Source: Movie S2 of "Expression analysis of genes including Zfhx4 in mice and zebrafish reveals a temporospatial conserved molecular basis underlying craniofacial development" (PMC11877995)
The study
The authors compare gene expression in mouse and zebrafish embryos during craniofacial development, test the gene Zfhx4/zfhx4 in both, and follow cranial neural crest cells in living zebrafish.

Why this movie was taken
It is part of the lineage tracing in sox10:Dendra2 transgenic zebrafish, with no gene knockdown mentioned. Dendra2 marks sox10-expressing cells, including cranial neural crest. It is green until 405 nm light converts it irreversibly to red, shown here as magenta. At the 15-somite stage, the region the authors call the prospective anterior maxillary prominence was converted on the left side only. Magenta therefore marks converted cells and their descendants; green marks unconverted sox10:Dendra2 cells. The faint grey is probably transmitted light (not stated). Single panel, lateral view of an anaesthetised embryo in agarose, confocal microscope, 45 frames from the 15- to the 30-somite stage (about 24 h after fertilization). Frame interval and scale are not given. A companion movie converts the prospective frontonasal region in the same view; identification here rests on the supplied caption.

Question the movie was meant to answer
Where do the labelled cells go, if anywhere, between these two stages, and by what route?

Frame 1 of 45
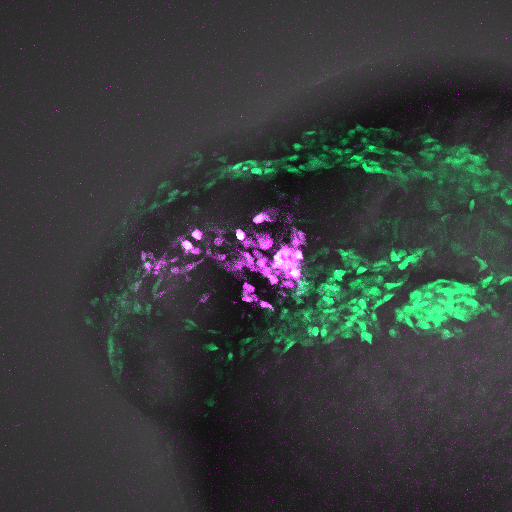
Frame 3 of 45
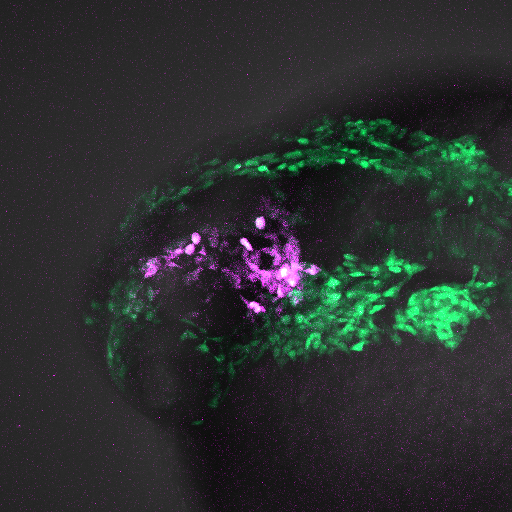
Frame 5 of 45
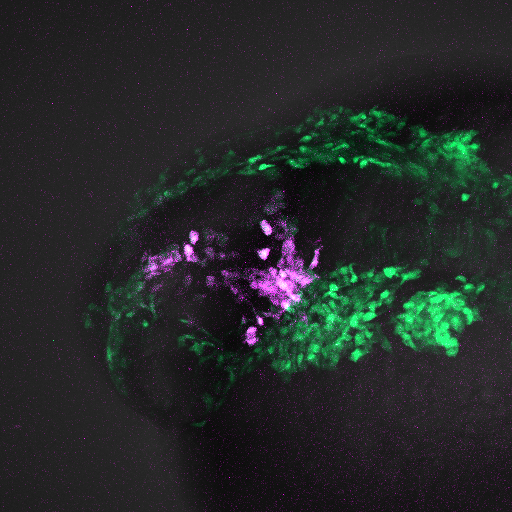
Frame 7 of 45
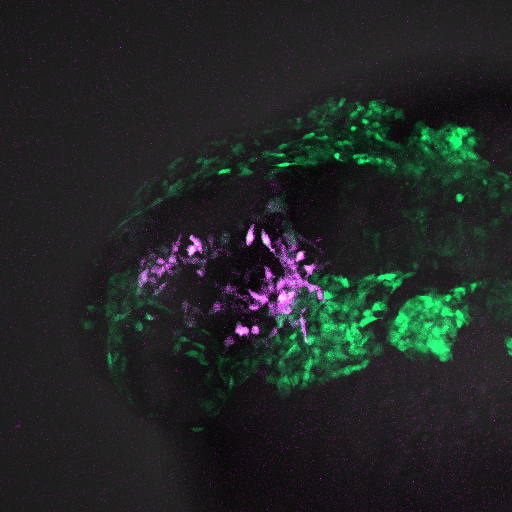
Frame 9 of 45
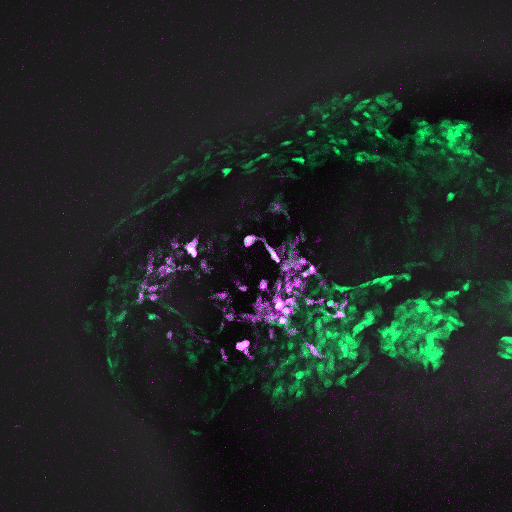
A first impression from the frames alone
A few converted cells seem to keep making new Dendra2 while most tagged cells do not. Seen: these cells become nearly white in the overlay, with high unconverted plus converted signal, and stay bright to the end while most tagged cells fade as purely converted. My earlier measurement found the unconverted share similar to other bright tagged cells at frame 1 and higher from frame 16. Known: converted Dendra2 cannot revert, so regained unconverted signal means new synthesis. Inference: the pair keeps sox10 on, as pigment or glial precursors do, while their neighbours shut it off as ectomesenchyme. That would make this a live fate readout in an experiment meant only for tracing.

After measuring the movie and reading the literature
Two tagged crest cells keep their unconverted Dendra2
In one zebrafish movie, two photoconverted crest cells above the eye stay bright and turn whiter because their green signal holds while their red falls, but tagged cells in general also whiten and continued sox10 reporter production was not demonstrated.

Stated first: the test that would show continued synthesis, a lasting rise in green, came out against it, and the starting ratio cannot be read because red is clipped. Bleaching calibration, raw stacks, late reconversion and fate markers are unavailable.

Left-side neural crest above the eye was converted from green to red Dendra2 at 15 somites and followed to 30 somites. Two cells meet above the eye by about frame 8 and remain conspicuously bright. The first reader proposed that they keep making Dendra2 while most tagged cells do not.

Both cells (2 of 2, one embryo) do whiten. Their green-to-red ratio goes from 0.69 at frame 1 to 0.82-0.90 in sampled frames 19-39. It exceeds all other tagged peaks in 5 of 15 time windows. Red and green share one outline, so an overlying unconverted cell is unlikely.

Three results limit the reading. Red is clipped in 70% of the pair's pixels at frame 1. A simulation shows such clipping can make a true ratio of about 0.44 look like 0.72, so it hides early red rather than creating late whitening. Green is held, not regained: integrated green is 31 in frames 9-12, 33 in 13-16 and 26 in 37-40, while red falls from 45 to 33. And whitening is graded and general: other tagged peaks go from 0.40 to 0.58 by frames 16-18, then settle near 0.5. The pair's advantage is about 1.5-1.7-fold after frame 3 and does not climb steadily.

In the frontonasal movie S1, one bright cell, seen as two bodies from frame 33, goes from 0.97 to mostly 1.2-1.3 with little clipping. It is not unique: other S1 peaks reach 1.1-1.7, and the S1 population whitens as a whole. Redder signal beside it is often 0.56-0.69 but sometimes 0.72-1.10 and was not tracked, so it cannot serve as a bleaching control. The dorsal movie S3 shows no clear change.

I put continued production in these two cells at about 45% and retained unconverted protein with unequal loss of the colours at about 42%. Nothing supports pigment or glial fate.

The paper treats conversion as a label and reports only destinations. The nearest paper opened, PMC3349740, already describes ectomesenchyme precursors lowering sox10 from about 15.5 hpf. Some nasal crest cells raise Sox10 near 24 hpf, and periocular sox10 is partial at 24 hpf. What is left as new is small: two cells, one embryo, green held while red falls.

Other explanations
1. Leftover unconverted protein retained in two bright, slowly diluting cells, with faster loss of red than green (bleaching or display scaling): about 42%. For: population also whitens; pair keeps much red, which cannot be remade; no lasting green gain. Against: the pair's excess over other tagged peaks in frames 28-39; tagged cells do not all shift equally. 2. Saturation as the full cause: about 5%. Clipped red inflates the early ratio, the opposite of a rise; cell B, lightly clipped (14%), still goes 0.84 to 0.98 between frames 10-12 and 19-21. 3. Unconverted cell overlapping in projection: about 5%. A faint green strand passes near cell B in frames 23-29, but outlines coincide. 4. Change of depth, altering green more than red: about 3%, untested.

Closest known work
Nearest: PMC3349740 (opened, passages): ectomesenchyme precursors begin to lower sox10 from about 15.5 hpf while non-ectomesenchyme keeps neural, glial and pigment programmes. Same: the predicted split. Differs: in situ and reporters, no photoconversion ratio. PMC3601810 (opened, passages): some nasal crest cells raise Sox10:eGFP and Sox10 protein from about 24 hpf as they become olfactory microvillous neurons; warns that stable eGFP persists after sox10 falls. Same: selective reporter rise in few crest cells, a lead only for the S1 cell. Differs: place, fate, ubiquitous nuclear Dendra2 for conversion. PMC7266958 (opened, passages): sox10 transcript partly periocular at 24 hpf, more uniform by 32 hpf. PMC2872819 (opened, passages; no regained-green result in them). PMC3630207 (search listing only): Dendra2 green and red used for protein turnover in plant roots. Left as new: only that two supraocular cells in one embryo hold green while red falls.

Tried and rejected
Repeated or spliced frames: none (frame differences 7.6-13.4). Colour-mixing error: rejected. Overlapping unconverted cell: disfavoured. Saturation as cause of whitening: rejected by simulation, though it spoils early values. Unsaturated rim pixels: unstable in early frames. Front-pair trace after frame 24: rejected, the peak jumps to another cell. Lasting rise in pair green: not found. S1 neighbour as a clean bleaching control: dropped, because its readings vary from 0.56 to 1.10 and it was not tracked as one cell. Following the pair in S3: not possible.

